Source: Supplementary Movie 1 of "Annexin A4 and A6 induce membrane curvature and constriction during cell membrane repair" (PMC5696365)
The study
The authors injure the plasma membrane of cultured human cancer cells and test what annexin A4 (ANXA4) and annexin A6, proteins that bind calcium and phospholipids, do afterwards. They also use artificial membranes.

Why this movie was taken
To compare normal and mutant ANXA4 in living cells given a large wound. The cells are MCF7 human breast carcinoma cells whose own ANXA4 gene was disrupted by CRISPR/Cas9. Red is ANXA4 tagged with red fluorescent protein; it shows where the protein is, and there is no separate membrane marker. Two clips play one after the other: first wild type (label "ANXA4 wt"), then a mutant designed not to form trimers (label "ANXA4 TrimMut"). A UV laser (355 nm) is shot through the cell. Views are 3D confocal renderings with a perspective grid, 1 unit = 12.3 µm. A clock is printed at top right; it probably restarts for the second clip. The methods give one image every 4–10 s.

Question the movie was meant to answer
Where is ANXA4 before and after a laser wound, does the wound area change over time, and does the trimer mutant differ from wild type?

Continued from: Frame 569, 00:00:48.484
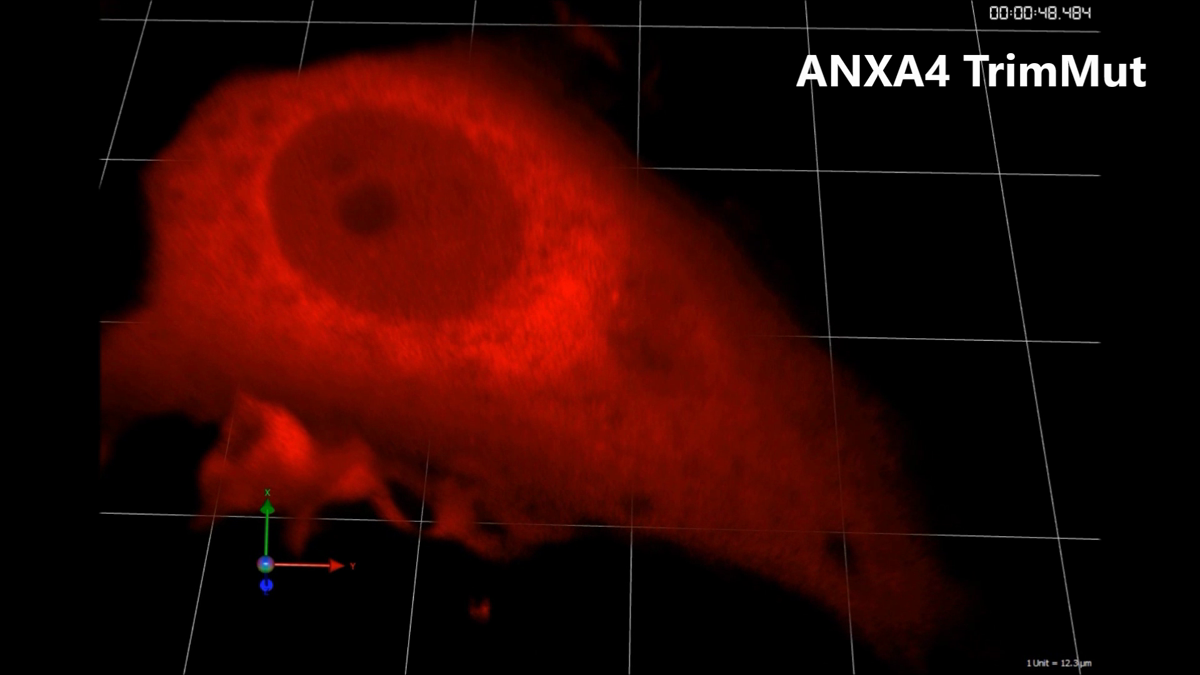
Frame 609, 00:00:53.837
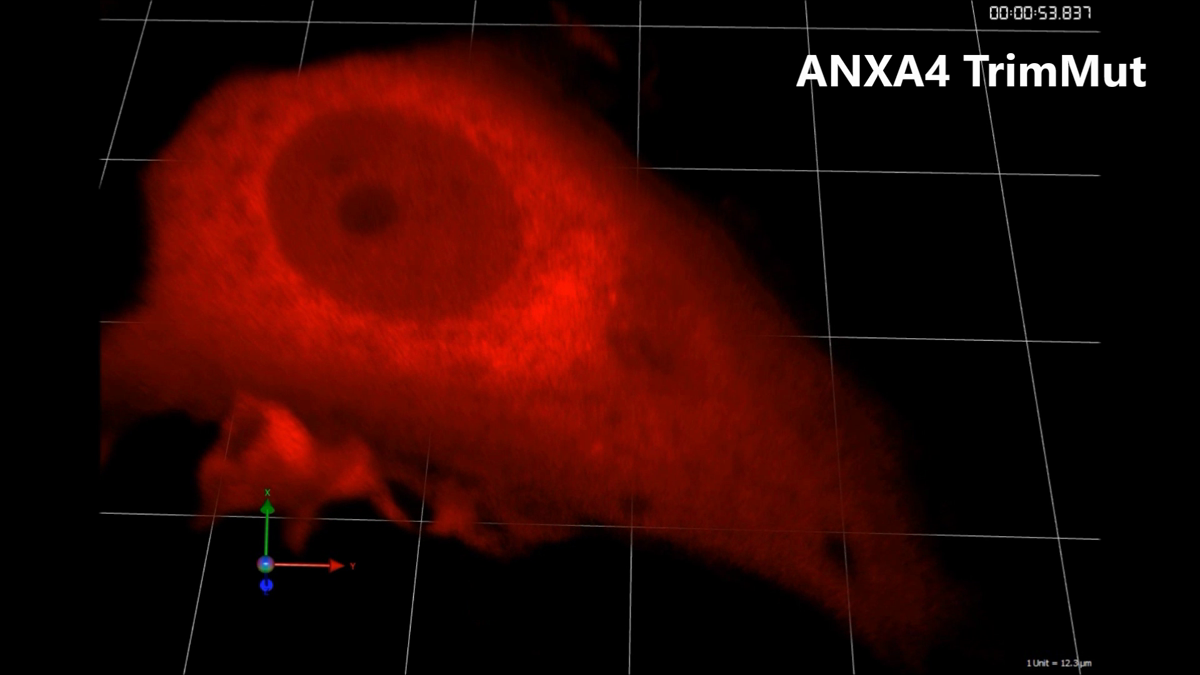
The trimer-mutant cell holds its near-steady state over these 5.4 s, apart from slight further filling at the wound. A faint remnant of the hollow remains beside the bright perinuclear zone at both 51.1 and 53.8 s, and its dim area is a little smaller by 53.8 s. The mutant forms no rim and gathers into no clumps there; only the weak punctum at the perinuclear edge persists. The nucleus stays dim, so about 40 s after the wound was first seen, the tagged protein has still not regained its resting distribution, as expected if nuclear re-entry is slow.

The ANXA4-bearing body outside the cell becomes compact and brighter by 51.1 s and is gone by 53.8 s. Such abrupt loss favours a loose fragment drifting out of the imaged volume over a growing protrusion, though a tip waving out of view is possible. It should not be read as membrane shed from this wound, because it lies well away from the site and was never seen leaving it.

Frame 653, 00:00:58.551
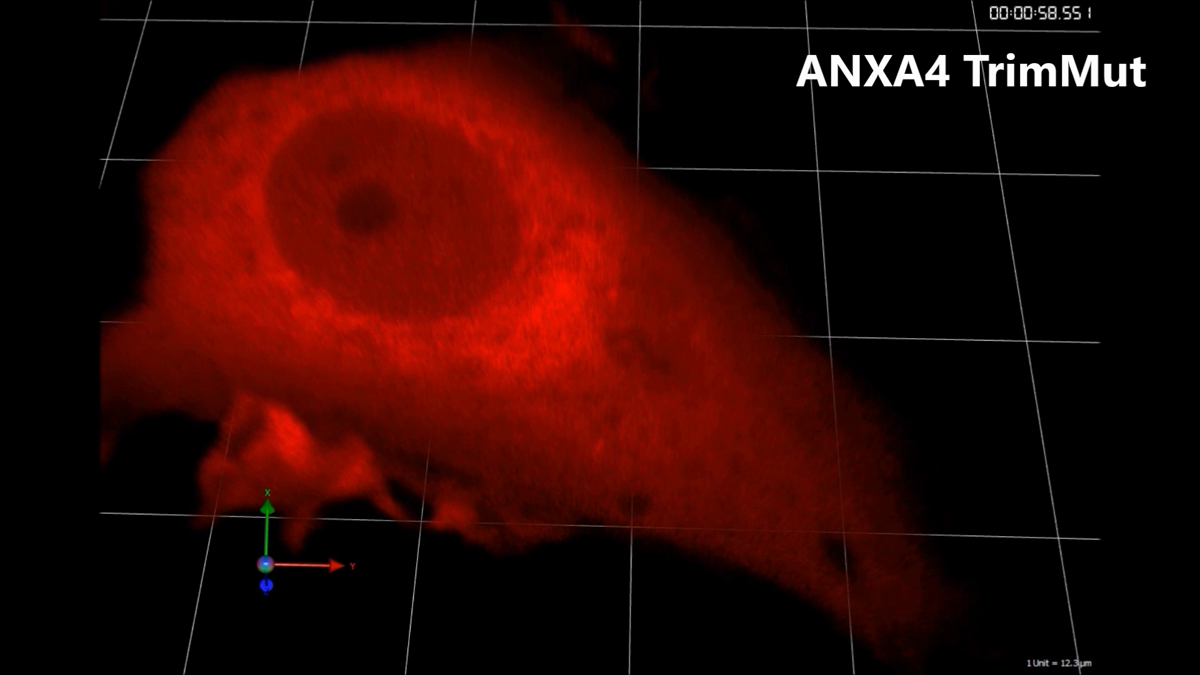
The trimer-mutant cell remains near steady state, with no clear change at the wound over these 4.7 s. A faint remnant of the hollow still lies beside the bright perinuclear zone at both 55.8 and 58.6 s, and its slight variation in contrast is within flicker. Mutant ANXA4 forms no rim and no new clumps there, and only the weak punctum persists at the perinuclear edge. If the mutant's lipid binding is intact, the cell is probably not taking in much calcium, so a resealed membrane over thin or dented cytoplasm remains the likelier reading, though a small opening is not excluded.

The nucleus stays dim roughly 45–56 s after injury. Slow re-entry of the tagged protein could explain this, but with no visible recovery yet, that remains a guess. The bright folds beside the cell barely move in this interval, but the looping one is clearly flatter than soon after injury, so the membrane there has been retracting or ruffling slowly. Whether that is a response to the wound cannot be told, because no uninjured stretch of similar length was filmed.

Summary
ANXA4 is a calcium sensor that is largely soluble at rest. In other work, calcium entering through a tear docks it onto anionic membranes, where trimers can form lattices and bend membrane [PMC9800579].

Wild type: ANXA4 was diffuse until 5.9 s. By 30.6 s, after a clock gap, a wound gap had opened, puncta had formed through the cytoplasm, bright discs lay near former voids, and the nucleus had lost over 40% of its displayed signal. A dense patch and partial rim surrounded a gap about 3 µm wide at 35 s. The gap lost about a third of its area by 37 s, shrank inside an ANXA4 ring at 39.3 s and had filled by 41 s. Clumps then faded, mainly by 47.8 s, probably as calcium fell, but the nucleus went on darkening until about 47.8 s.

Trimer mutant (restarted clock): the protein was diffuse at 2.4 s and had gathered around a gap about 4 µm wide by 13.1 s. It was mostly released by 17.9–20 s, while a hollow about 4 µm long remained, no shallower than before. The hollow held until about 25.6 s, then slowly refilled without a constricting rim; a faint remnant persisted at 58.6 s, with the nucleus still somewhat dim.

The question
The movie answers partly. Localization is clear: both proteins are diffuse before injury (wild type 0–5.9 s, mutant 0–2.4 s) and gather around the wound afterwards (30.6–39.3 s; 13.1–15.7 s), so recruitment does not visibly require trimers. The wild-type gap shrinks and fills as its ANXA4 rim moves inward (35–41 s). The mutant releases before its hollow fills, and the hollow fades without rim constriction (17.9–58.6 s). This supports trimers helping to hold and draw in the edge. The study's Movie 2 agrees: wild-type protein largely rolled up a membrane patch within 8 s, whereas with the mutant a hole in the patch only widened slowly over 79 s. Slower or failed resealing in the mutant cell is not established: there is one cell of each, laser times are hidden, the mutant's gap was wider when first seen, depth may shift, and neither membrane nor calcium is marked. Durations rely on the printed clock, whose roughly 2 s steps are shorter than the 4–10 s in the methods.

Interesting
1. The nucleus loses ANXA4 signal after injury, by about 60% in wild type and a sixth in the mutant at once, and neither recovers. In the study's Movie 3, another wounded cell's nucleus, staying in place, also lost more than half its ANXA4 while distal cytoplasm kept its brightness, which favours real loss over a depth change. Cytoplasmic membranes may trap ANXA4 that leaves the nucleus, with trimers retaining it longer, or it may move to the nuclear envelope. Confidence: dimming high, explanation low, because expression differs. Test: envelope marker, nuclear calcium sensor and photoactivated nuclear ANXA4.

2. ANXA4 docks reversibly far from the wound. Pre-injury voids become bright discs or rings; in the mutant the ring is gone by 15.7 s and a hidden void is back by 17.9 s, while a wild-type void starts to reappear only at 47.8–51.6 s. Calcium may spread widely, with monomers detaching faster. Confidence: moderate for docking, low for kinetics. Test: calcium imaging with organelle markers, and FRAP or calcium-chelation release assays.

3. The folds beside the mutant cell change across injury: a strand brightens by about half at 13.1 s and fades by 17.9 s, in step with the wound, and the looping fold then flattens gradually to 58.6 s. The folds may belong to the injured cell and share its calcium rise, perhaps later supplying membrane or relaxing tension. Confidence: low; ordinary ruffling or a neighbour could explain it. Test: membrane dye and tension probe in injured versus sham-irradiated cells.

